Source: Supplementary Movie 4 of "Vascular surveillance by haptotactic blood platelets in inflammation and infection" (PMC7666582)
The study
The authors examine how single blood platelets, which have no nucleus, behave on adhesive surfaces and in inflamed vessels, and test the part played by the actin-nucleating Arp2/3 complex.

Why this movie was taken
To watch live platelets on a fibrinogen-coated coverslip when Arp2/3 is blocked with the drug CK666 (a red label marks CK666 in the later frames; the first frame has no drug label). The platelets are probably human, the paper's default for such assays. The text also cites this movie for mouse platelets lacking the Arp2/3 subunit Arpc2, so some clips may show these. The first and last frames appear to be different fields, so the movie may join several clips. Left: transmitted light, probably phase contrast. Right: green fluorescence of the same field, most likely Alexa Fluor 488-labelled fibrinogen on the surface; brightness reports where labelled fibrinogen is. The printed clock reads 00:00 in the first frame and 43:30 in the last, probably min:s, and may restart between clips. Scale bar 10 µm.

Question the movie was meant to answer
How do platelet shape, movement and the fibrinogen coating compare with and without Arp2/3 activity?

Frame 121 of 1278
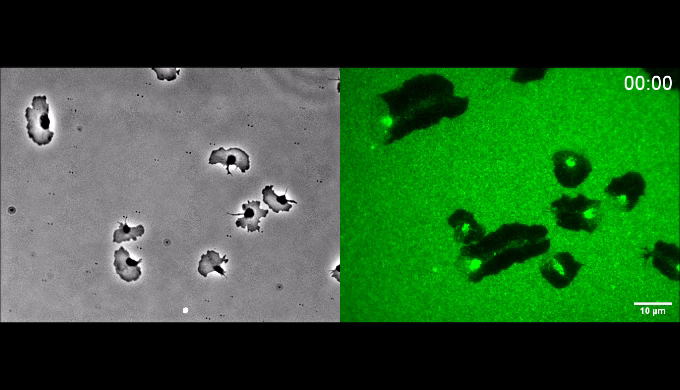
Platelets treated with CK689 have spread on this fibrinogen coat and have already remodelled it before the clock starts. The opening cards announce a test of Arp2/3 and myosin II inhibition on migration and retraction, and name CK689, the inactive relative of CK666, for this clip, so Arp2/3 should be active. Phase contrast shows several half-moon or ruffled cells, each with a thin lamellipodium to one side of a compact dark body, probably the contracted granule-rich centre; some trail spiky projections, probably retraction fibres.

From other work, platelets grip fibrinogen through integrin αIIbβ3. Arp2/3-nucleated branched actin pushes the lamellipodium forward, while myosin IIA pulls on the bound integrins, strips off weakly anchored fibrinogen and gathers it toward the cell centre.

The fibrinogen signal fits this: dark, cleared patches lie beneath or beside each platelet, and bright clumps coincide with the cell bodies. At least two platelets adjoin cleared tracks that extend well beyond their current outlines, roughly 20 µm long, with the lamellipodium facing the still-coated side. They have therefore probably migrated away from the stripped area, whereas neighbours with short patches have cleared mainly where they sit. Direction and speed cannot be confirmed from one frame.

Against this control, the experiment asks whether platelets without branched actin still form a lamellipodium, move, and collect fibrinogen, or whether only some of these abilities need Arp2/3.

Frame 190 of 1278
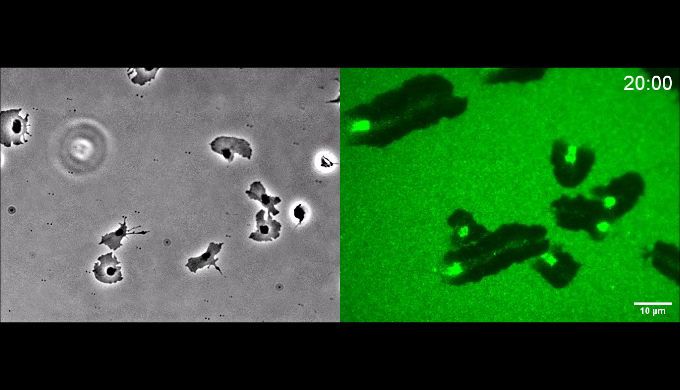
The CK689-treated platelets are crawling and sweeping fibrinogen as they go, confirming the migration inferred earlier, but they do not keep their early pace. The two with long cleared tracks advance about 7 µm and 5.5 µm into intact coat in 20 min; each covers more than 4 µm in the first 9 min, then slows, the lower one to little more than 1 µm in the last 11 min. Crawling therefore decays even with Arp2/3 active. Each carries its fibrinogen clump along beneath the cell body, and the clumps grow. The stripped track stays dark behind, so protrusion at the front is probably coupled to myosin-driven inward pulling on integrin-bound fibrinogen.

Both begin as half-moons and later show a rounder lamella, a loosening of polarity that goes with the slowing. Others move less: one beside a migrating neighbour draws out long rear fibres while its patch barely grows, probably because protrusion has weakened or its rear stays anchored. Two platelets met by 3 min, stayed close, and their cleared patches joined.

New platelets have settled from suspension and grown spikes, but have not spread; the coat under the one near the pair is still intact, suggesting clearance follows spreading.

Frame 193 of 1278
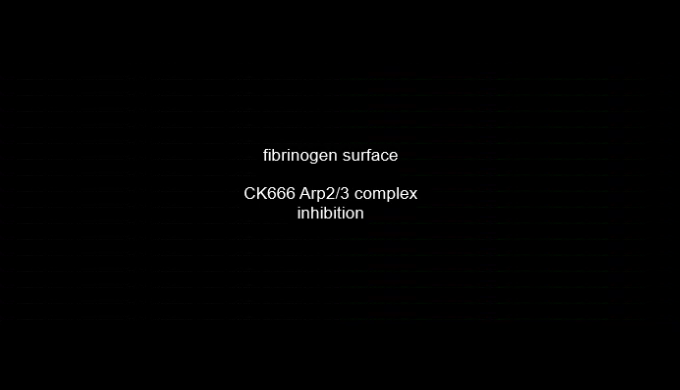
No platelets are visible now: a title card ends the CK689 control clip at 20:00 and announces Arp2/3 inhibition with CK666 on fibrinogen. The earlier platelets are thus the comparison state with Arp2/3 active. Their crawling and fibrinogen clearing were not interrupted by the inhibitor; the recording simply stops there.

From other work, CK666 keeps the Arp2/3 complex from reaching its active shape (PMC9189929), so new actin branches should not form, while formin-built linear filaments and myosin IIA remain available. If the lamellipodium depends on branching, treated platelets should lose their broad, thin front and probably rely on spikes. If myosin pulling on integrin αIIbβ3 is enough to strip fibrinogen, they could still clear the coat beneath them, perhaps without leaving long tracks. These are predictions. Because the opening card named the treatment of the clip after it, this card most likely describes platelets already in CK666.

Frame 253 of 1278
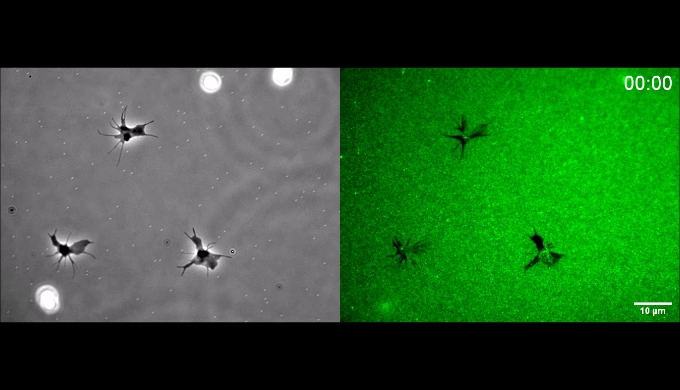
A different set of platelets now grips the coat with long thin spikes rather than the broad, half-moon fronts of the CK689 cells. Three adherent platelets are star-shaped, about 15 µm across spike tips, with only small webs between some arms. The card announced CK666, so this is the shape expected if formin-built or bundled actin extends filopodia while branching is reduced. In other work, platelets lacking the Arp2/3 subunit ARPC1B also spread on fibrinogen as spiky cells with limited lamellipodia (PMC5382316). It could partly be an early spreading stage, because normal platelets also extend filopodia first.

These platelets already strip fibrinogen. Dark clearings follow their arms and webs, while some coat and a few bright specks remain under the centres. Myosin IIA is probably pulling integrin-bound fibrinogen inward along each arm. No cleared track extends away from any cell, so none has visibly migrated, though they may simply have attached recently. The bright round cells, probably unspread platelets, leave the coat intact, again suggesting that clearing needs spreading. The clock restarts at 00:00, so movement cannot yet be judged.

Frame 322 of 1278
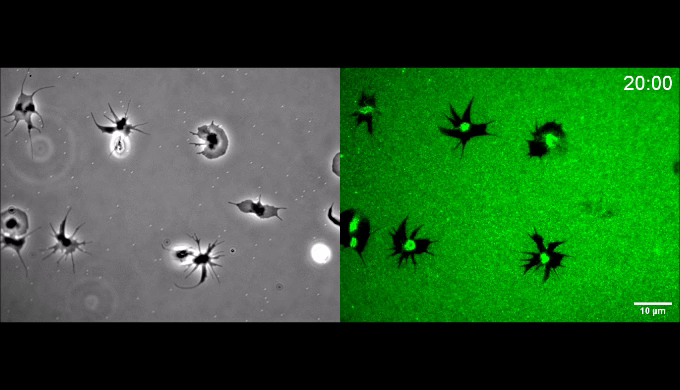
The three star-shaped platelets in CK666 pull fibrinogen inward without crawling. Over 20 min their bodies stay over the same sites while their arms become more spiky and lose most of their webbing. Fibrinogen condenses into a compact central clump, by about 6–10 min in two cells and nearer 14 min in the third, and the dark footprint that follows the arms grows two- to threefold, fastest early. This probably reflects myosin IIA pulling on integrin-bound ligand, with collection slowing as nearby coat runs out.

Newcomers behave differently. One platelet, still round at 6 min, has spikes and webs by 8–10 min, fills them into a broad lamella by 14 min and is half-moon shaped by 20 min. Its body has shifted 2–3 µm toward the lamella, leaving cleared coat at its spiky rear. Another spreads into two webbed arms between 16 and 20 min, with its coat barely disturbed, again placing spreading before clearance.

The stars' stable shape while CK689 cells kept broad sheets for the same 20 min makes early spreading a poor explanation. The newcomer's lamella shows that inhibition is incomplete or uneven. In other work CK666 fails to block branching by complexes containing ArpC1B (PMC11316031), the main ARPC1 isoform in platelets (PMC5382316), so residual branching is plausible.

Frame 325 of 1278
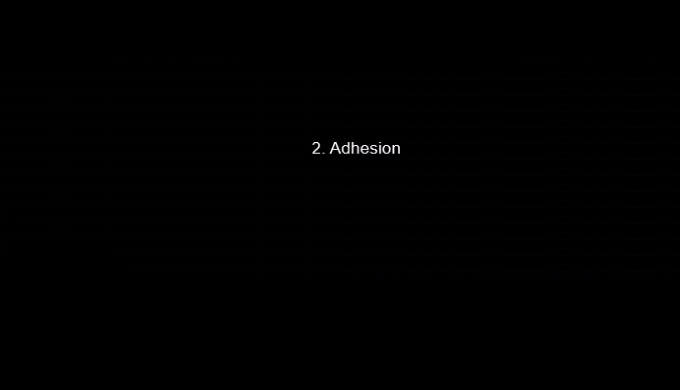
No platelets are visible: the CK666 clip has ended at 20:00 and a card reading "2. Adhesion" appears, so this interval shows no biological change. The stars had reached a compact, stationary state with fibrinogen gathered at their centres, while the half-moon platelet was still clearing coat and the two-armed newcomer had barely begun.

The clip ends without a separate drug addition, which fits platelets kept in CK666 throughout. Arp2/3 inhibition therefore left gathering intact and favoured stars, although the half-moon lamella argues against a complete block in every cell. With only three stars and a few newcomers in one field, how often the block fails cannot be judged.

The card's numbering does not say which treatment comes next. In other work, platelets first anchor through integrin αIIbβ3, then spread and sometimes migrate.

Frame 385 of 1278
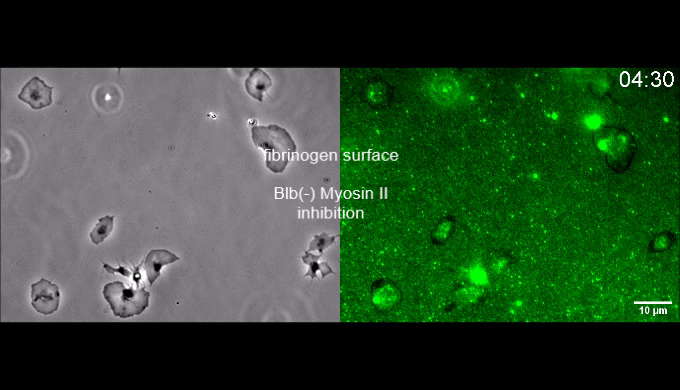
Platelets in a new experiment are spreading into broad, thin sheets while clearing little fibrinogen. The card announces (−)-blebbistatin, which in other work stalls myosin II without blocking Arp2/3 branching, and in platelets removes traction force while leaving spreading intact (PMC10877441). Most spread cells here are rounded or fan-shaped, with a continuous lamella and few spikes. That fits branched-actin protrusion without strong contraction, though a small cluster includes a spiky, compact cell.

Beneath them, the coat is mainly dark in a narrow rim under the outer lamella, while signal remains or gathers farther in. No long stripped track is visible. Probably the actin's rearward flow, or residual myosin activity, still drags ligand a short way, but not into the compact clumps with wide clearings seen earlier. How long the platelets had been attached by 04:30 is not shown, so early spreading could also explain the limited clearing.

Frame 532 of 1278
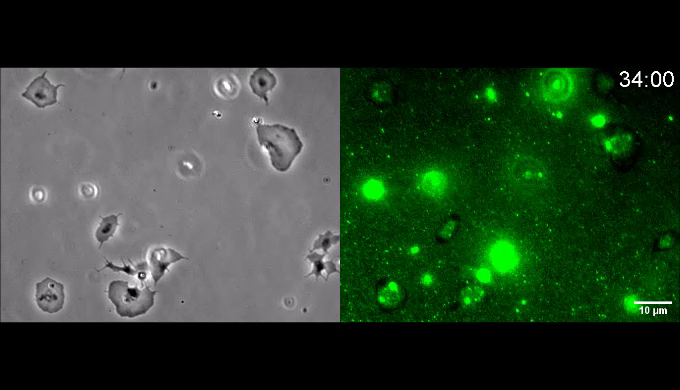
With myosin II inhibited, the spread platelets keep their broad lamellae but neither crawl nor gather the coat into clumps. Over nearly 30 min each stays on its site, with only modest edge changes. The largest one clears a little more at first: under one lobe its dark rim deepens into a crescent by about 10 min, then hardly progresses. Fibrinogen farther in remains dispersed or patchy instead of condensing into one central clump. This weakens early spreading as the explanation for limited clearing: branched actin can probably hold a lamella open, but with little myosin pull on αIIbβ3 the platelet cannot strip ligand over a wide area or move its body forward. The early crescent probably reflects actin's rearward flow or residual myosin activity.

Several cells, including the small elongated one, sharpen their corners into short spikes, perhaps where the edge withdraws between adhesions. One rounded platelet gains a second bright spot at 07:00, when a small dark particle lands on its margin, and the two stay together, so this was deposited, not collected from the coat. Other suspended bodies, probably unspread platelets, drift past without spreading.

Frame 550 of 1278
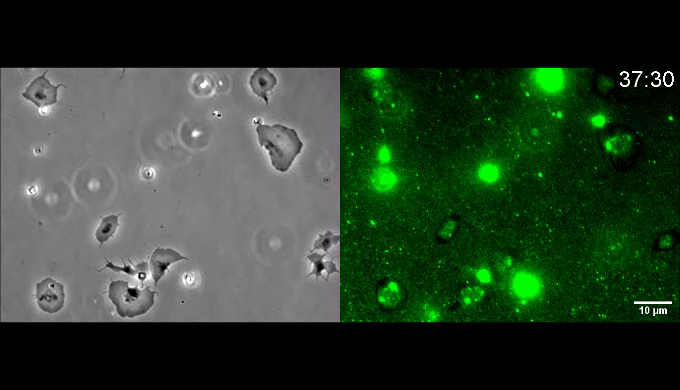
The myosin-inhibited platelets have settled into a steady state: over these 3.5 min none crawls, and none visibly clears more of the coat. The elongated platelet shows this best, since its dark ends and the patchy fibrinogen beneath its middle keep the same arrangement throughout. The large lamella-bearing cells also hold their outlines, so their actin edge is probably balanced between slow assembly and disassembly, with too little contraction to compact the bound ligand or pull in the rear.

One suspended body, probably an unspread platelet, lingers over the fan-shaped cell in the cluster, moves to its edge, and lies clear of it by 37:30. It therefore did not attach firmly. With its glare gone, a small fibrinogen spot is visible under the fan-shaped cell. The spot was already there at 35:30, so it is not new collection. Other suspended bodies keep drifting without spreading, and the bright fluorescence they carry changes place with them, independently of the coat.

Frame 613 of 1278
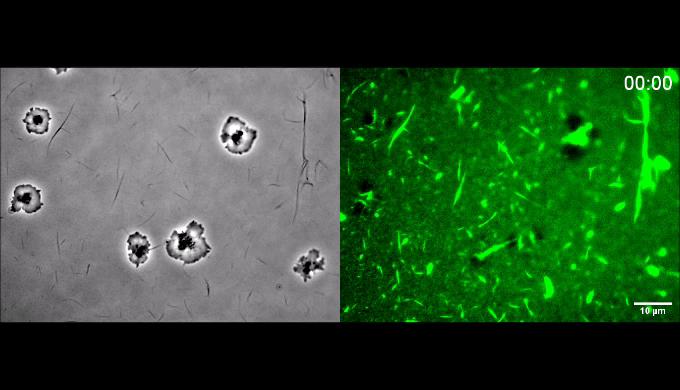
The experiment now changes the substrate: a card announces cross-linked fibrin with CK689, an inactive relative of CK666, so Arp2/3 should remain active. A new set of platelets has already spread into mostly rounded sheets around compact dark centres, with ragged, ruffled margins that fit branched-actin protrusion.

These platelets meet a mesh containing stiff-looking fibres and bundles as well as a diffuse coat. In other work, factor XIIIa covalently links fibrin, making it harder to pull apart than adsorbed fibrinogen. Even so, one platelet has gathered fibrin into a three-pointed central mass, with dark pockets between the points, probably where myosin IIA pulled through αIIbβ3. Two neighbours share a bright bundle stretching between them, with small clearings beneath each, and may be tugging on the same fibre.

Clearing is otherwise patchy and no long stripped tracks are visible. The cross-links may resist stripping and hence migration, but the clock has restarted at 00:00, so movement cannot yet be judged.

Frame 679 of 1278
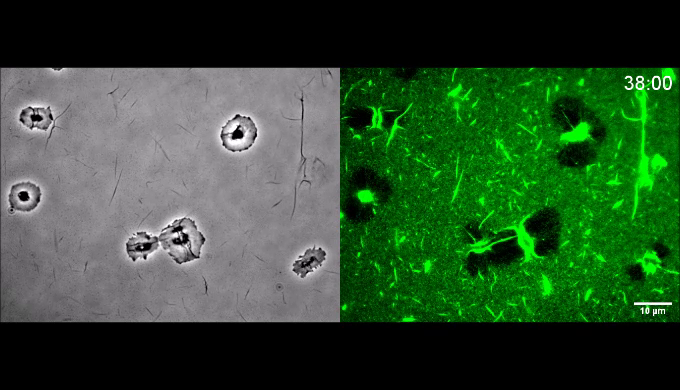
With CK689, the platelets stay spread and gather cross-linked fibrin into dense central masses, but none crawls away. My earlier suggestion that the cross-links might prevent wide stripping looks wrong: paired or ring-like clearings open around every platelet, mostly in the first 12 min, then slow, although softer focus at 00:00 may exaggerate the start. The leftmost platelet turns branched fibrin into a compact clump and becomes evenly round, while the larger platelet of the pair draws two parallel bundles into one thick bundle.

Myosin IIA probably pulls inward through αIIbβ3 as the branched-actin lamella keeps reaching new fibrin. Strands still joining these masses to the surrounding mesh suggest the load stays anchored on several sides, so opposing pulls probably hold each cell in place.

The pair moves about 3 µm closer along the shared fibre, their edges nearly touching by 18 min and their clearings joining. Their pulling probably tensions the bundle and draws the cells together, a small-scale version of clot retraction.

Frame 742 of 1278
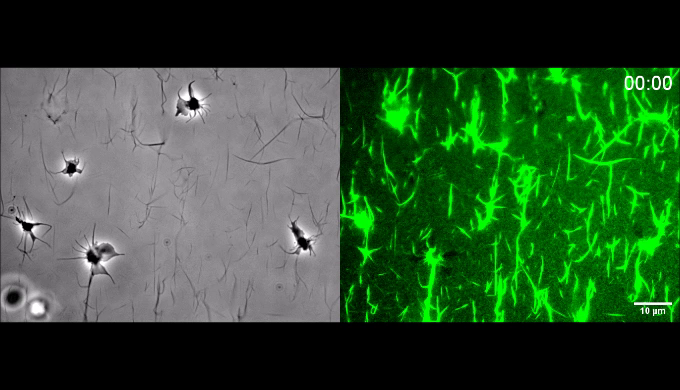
With Arp2/3 inhibition announced by the card, a new set of platelets holds cross-linked fibrin with spikes instead of the rounded sheets seen with CK689. Their bodies are compact and dense, with thin arms that probably contain unbranched, bundled actin. The loss of a broad lamella fits a block in branching and makes CK666 a likelier cause of the earlier stars, although early spreading is not excluded at 00:00. The block looks incomplete or leaves another route to sheets: the lowest attached platelet keeps pointed webs between some arms, and the uppermost a small flap.

Contact with fibrin persists. The lowest platelet sits at the end of a long fibre, over a star-shaped fibrin mass flanked by small dark slits, so myosin IIA has probably begun pulling along its arms. The smallest has only tiny clearings. Bright fibrin alone does not prove collection, since this mesh is more heavily bundled than the CK689 one and a large mass near the top has no obvious platelet on it.

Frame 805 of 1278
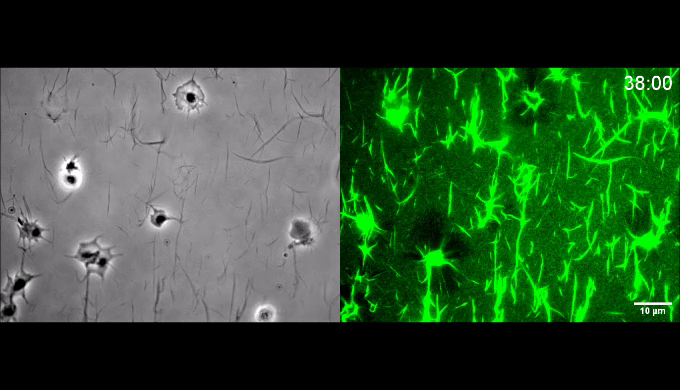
Even with Arp2/3 inhibition announced, these platelets pull cross-linked fibrin inward without crawling. The lowest platelet draws short fibres into the mass at the end of its long bundle. The dark area beside it grows until about 26 min, then changes little, and it extends past the cell's final edge into ground its long arms covered at 8 min. Those arms probably hauled fibrin in as they shortened, through myosin IIA pulling on αIIbβ3, so strong contraction does not seem to need a broad branched-actin front.

Shape responds less uniformly. The small upper-left platelet stays spiky, whereas the uppermost spreads into a rounded sheet by 26 min around a fibrin ring, and the rightmost opens a squarish web over a new clearing. My earlier reading of the spikes as an Arp2/3 block looks too strong: early spreading contributed, and inhibition is probably partial.

Newcomers at the lower left extend spikes and clear fibrin; the central one stays small and gathers little. Between 34 and 36 min the rightmost platelet abruptly turns round and pale, losing its dark centre, while the fibrin it had gathered stays in place. This is possibly procoagulant ballooning or lysis.

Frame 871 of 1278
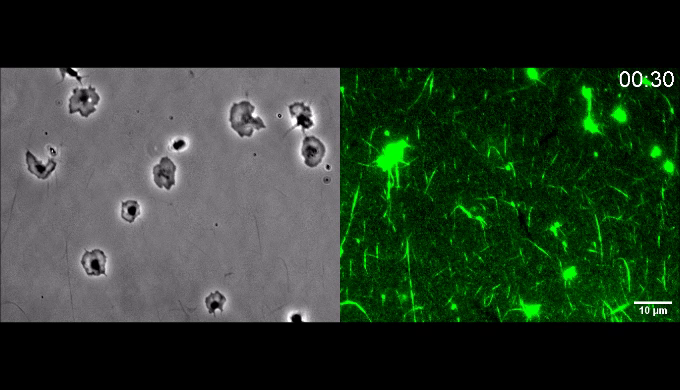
The experiment now tests myosin II inhibition on cross-linked fibrin, and a new set of platelets has spread into thin, ragged-edged sheets without obvious fibrin collection. Several keep a compact dark centre, probably packed granules, inside a broad lamella, so branched-actin protrusion appears to persist under blebbistatin, as it did on fibrinogen.

Beneath most of these cells the fibrin fibres remain scattered, with neither a central mass nor the paired or ring-like clearings seen with CK689. That fits too little myosin IIA pull on αIIbβ3 to bend or bundle the mesh. The crescent-shaped platelet is different: it partly overlaps a large fibrin mass lying in its concave side, and a notched platelet adjoins a smaller one. No dark halo surrounds the large mass, and other bright clumps have no platelet on them, so these cells may have spread against pre-existing aggregates.

At 00:30 limited time could still explain the lack of gathering, and movement cannot yet be judged.

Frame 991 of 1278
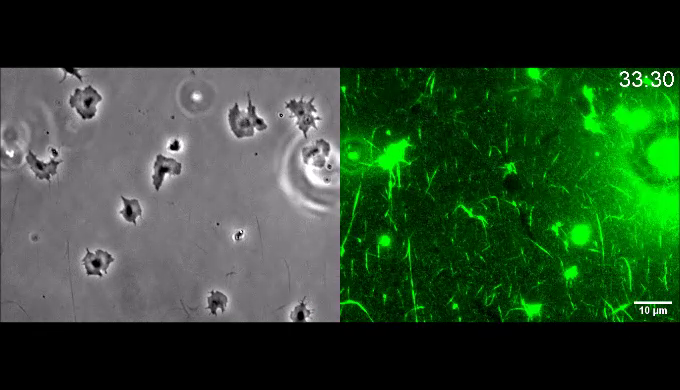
Under blebbistatin, the platelets hold their sites on cross-linked fibrin for 33 min without crawling, and most leave the surrounding fibres as they were. Time was therefore not the main limit on gathering. The mass beside the crescent-shaped platelet barely changes, supporting a pre-existing aggregate.

The block is not absolute. By 6:30 the central platelet has withdrawn one side of its sheet, becoming L-shaped by 11:00. A small dark hole opens where that side had been, beside a compact fibrin tuft, and then both stay nearly unchanged. Its retracting edge probably dragged attached fibrin inward through residual myosin activity or actin's rearward flow. A smaller clearing also opens under the notched platelet, beside its fibrin strand.

Several margins turn jagged and spiky, as on fibrinogen, probably where the edge withdraws between adhesions. One body settles by 11:00 but never spreads. The late brightening near the rightmost cells comes from an out-of-focus floating body, not fibrin collection.

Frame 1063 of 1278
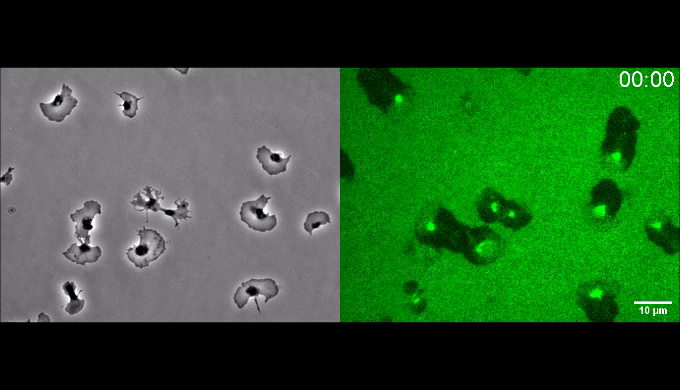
The experiment returns to fibrinogen with a new set of platelets that have already polarised and migrated, because the card announces CK666 "after initiation of migration". No drug label is on screen at 00:00, so this is probably the pre-drug state with Arp2/3 active.

Most cells are half-moons with a smooth, broad lamella over largely intact coat. A fibrinogen clump sits under each dark body, and a stripped track, up to about 16 µm long, lies on the concave rear side. The lowest large platelet still drags a tail into its track. Tracks point in different directions, so the cells probably steer themselves rather than follow flow. Two tracks join behind platelets facing opposite ways, probably after they crawled apart. The spiky pair has cleared mainly beneath itself, and one small spiky platelet has barely cleared any.

Each cell can now serve as its own control: this tests whether branched actin must keep forming to sustain the lamella and crawling, separately from its role in initial spreading.

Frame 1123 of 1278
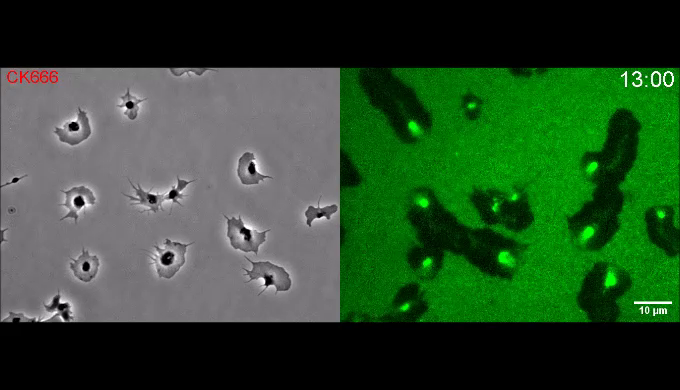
Branched actin now appears to be limiting at the cell edge: within about 3 min of the last frame without the drug label, most smooth fronts turn jagged. Through 08:30, the half-moons crawl normally, most at about 0.5–0.7 µm/min; the middle-right platelet carries its fibrinogen clump about 5 µm, and the upper-right cell advances until their tracks join. The tethered left pair separates by 05:00, and its lower member gathers its own clump.

The CK666 label is on by 09:30, when points already show on the lower-right platelet. By 11:30 spikes project from the left, middle-right and lower-right platelets, with concave membrane between many points, and the rightmost cell narrows into arms. Probably branched networks disassemble without replacement while bundled or formin-built filaments persist. The spiky pair and the lower-central cell already had spikes, so those are not drug-specific.

Substantial lamella remains, and several clumps still shift by about 2 µm between 08:30 and 13:00, only slightly slower than before. The clumps stay compact, consistent with preserved myosin IIA pulling, but whether crawling stops needs longer observation.

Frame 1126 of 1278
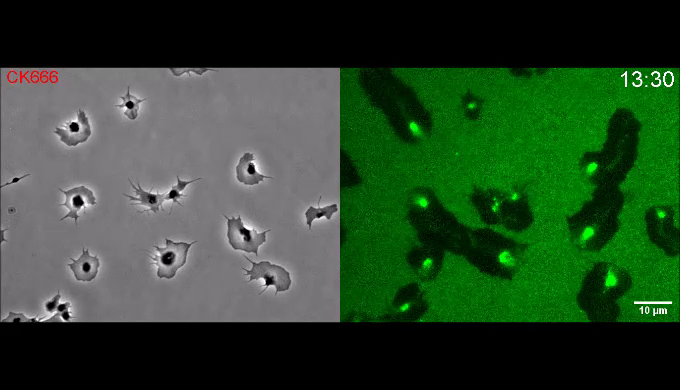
The platelets mainly keep their jagged shapes over these 30 s, and none visibly crawls or strips new coat. At the roughly 0.6 µm/min one migrating cell managed before the drug, a platelet would advance only about 0.3 µm in this time, so the lack of movement does not yet show that Arp2/3 block has stopped crawling.

The edges still change slightly. The lower-left platelet looks more angular, with a clearer point at its top, and the lower-central one redraws its margin into straighter or concave stretches between points. This fits continued turnover of the lamella, probably with membrane sinking between bundled-actin spikes where branched networks are not replaced, though ordinary edge fluctuation could look the same.

The fibrinogen clumps stay compact beneath the cell bodies, and the cleared tracks keep their outlines. The platelets therefore still hold what they gathered, probably through αIIbβ3, but this interval does not show whether myosin IIA is still collecting more.

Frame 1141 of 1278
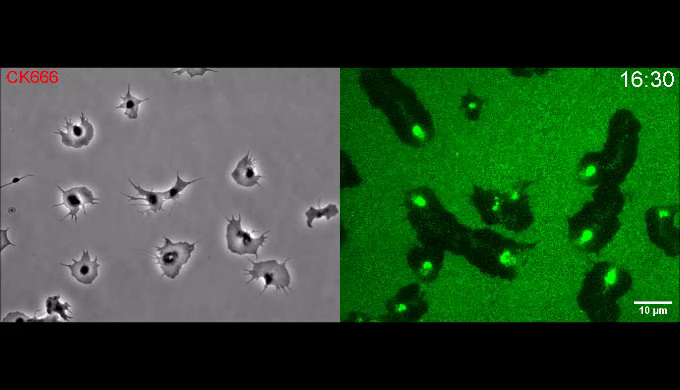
Arp2/3 block is now reshaping the cells toward spikes, while contraction on the coat continues. The lower-right platelet gains more points along its once smooth front, the platelet above and left of the rightmost cell goes from half-moon to roughly triangular, and the upper-left one bristles along its rear. Reduced branching probably lets membrane sink between bundled, formin-built filaments, although much sheet remains, so older networks may be slow to disassemble or inhibition is partial.

The arms themselves strip ligand. A dark wedge deepens under the right arm of the tethered pair, and a thin clearing lengthens along the lower-central platelet's arm, which then shortens. Myosin IIA probably drags αIIbβ3-bound fibrinogen along these narrow contacts, without needing a broad lamella.

Crawling is weaker but not stopped: the upper-left and upper-right platelets carry their clumps about 1.3 and 1.1 µm into intact coat in 3 min, while most others shift less than 1 µm, below the earlier pace of about 0.6 µm/min. The drug cannot be given all the credit, because CK689-treated migrators on fibrinogen also slowed within about 10 min.

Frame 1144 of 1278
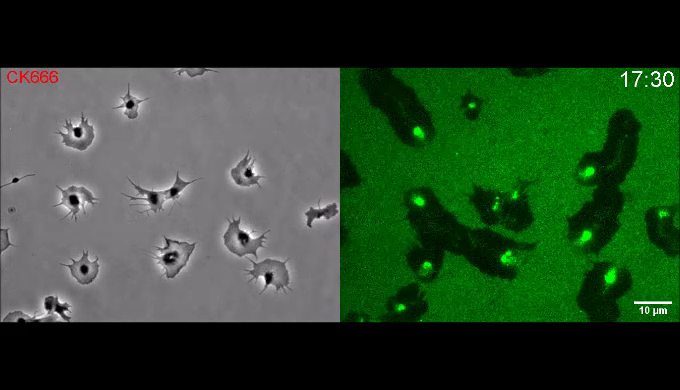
The platelets keep what they have gathered but gain almost nothing new over this minute, while their edges continue to remodel under the CK666 label. The lower-central platelet shows this best: its margin becomes more angular, with straight or concave stretches between points. The roughly triangular cell near the upper right also becomes more notched. Existing sheet is probably withdrawing between bundled-actin spikes because branched networks are not fully replaced, although ordinary edge turnover could contribute. The lamella remains broad in several cells, so the change is gradual.

The fibrinogen clumps stay compact and shift by little more than the measurement uncertainty, and the tracks and the wedge under the tethered pair's right arm keep their outlines. The intact coat dims evenly, far from cells as well as near them, so this is an imaging change, not stripping. At the pre-drug pace, a platelet would advance only about 0.6 µm, so one minute cannot show whether crawling has stopped.

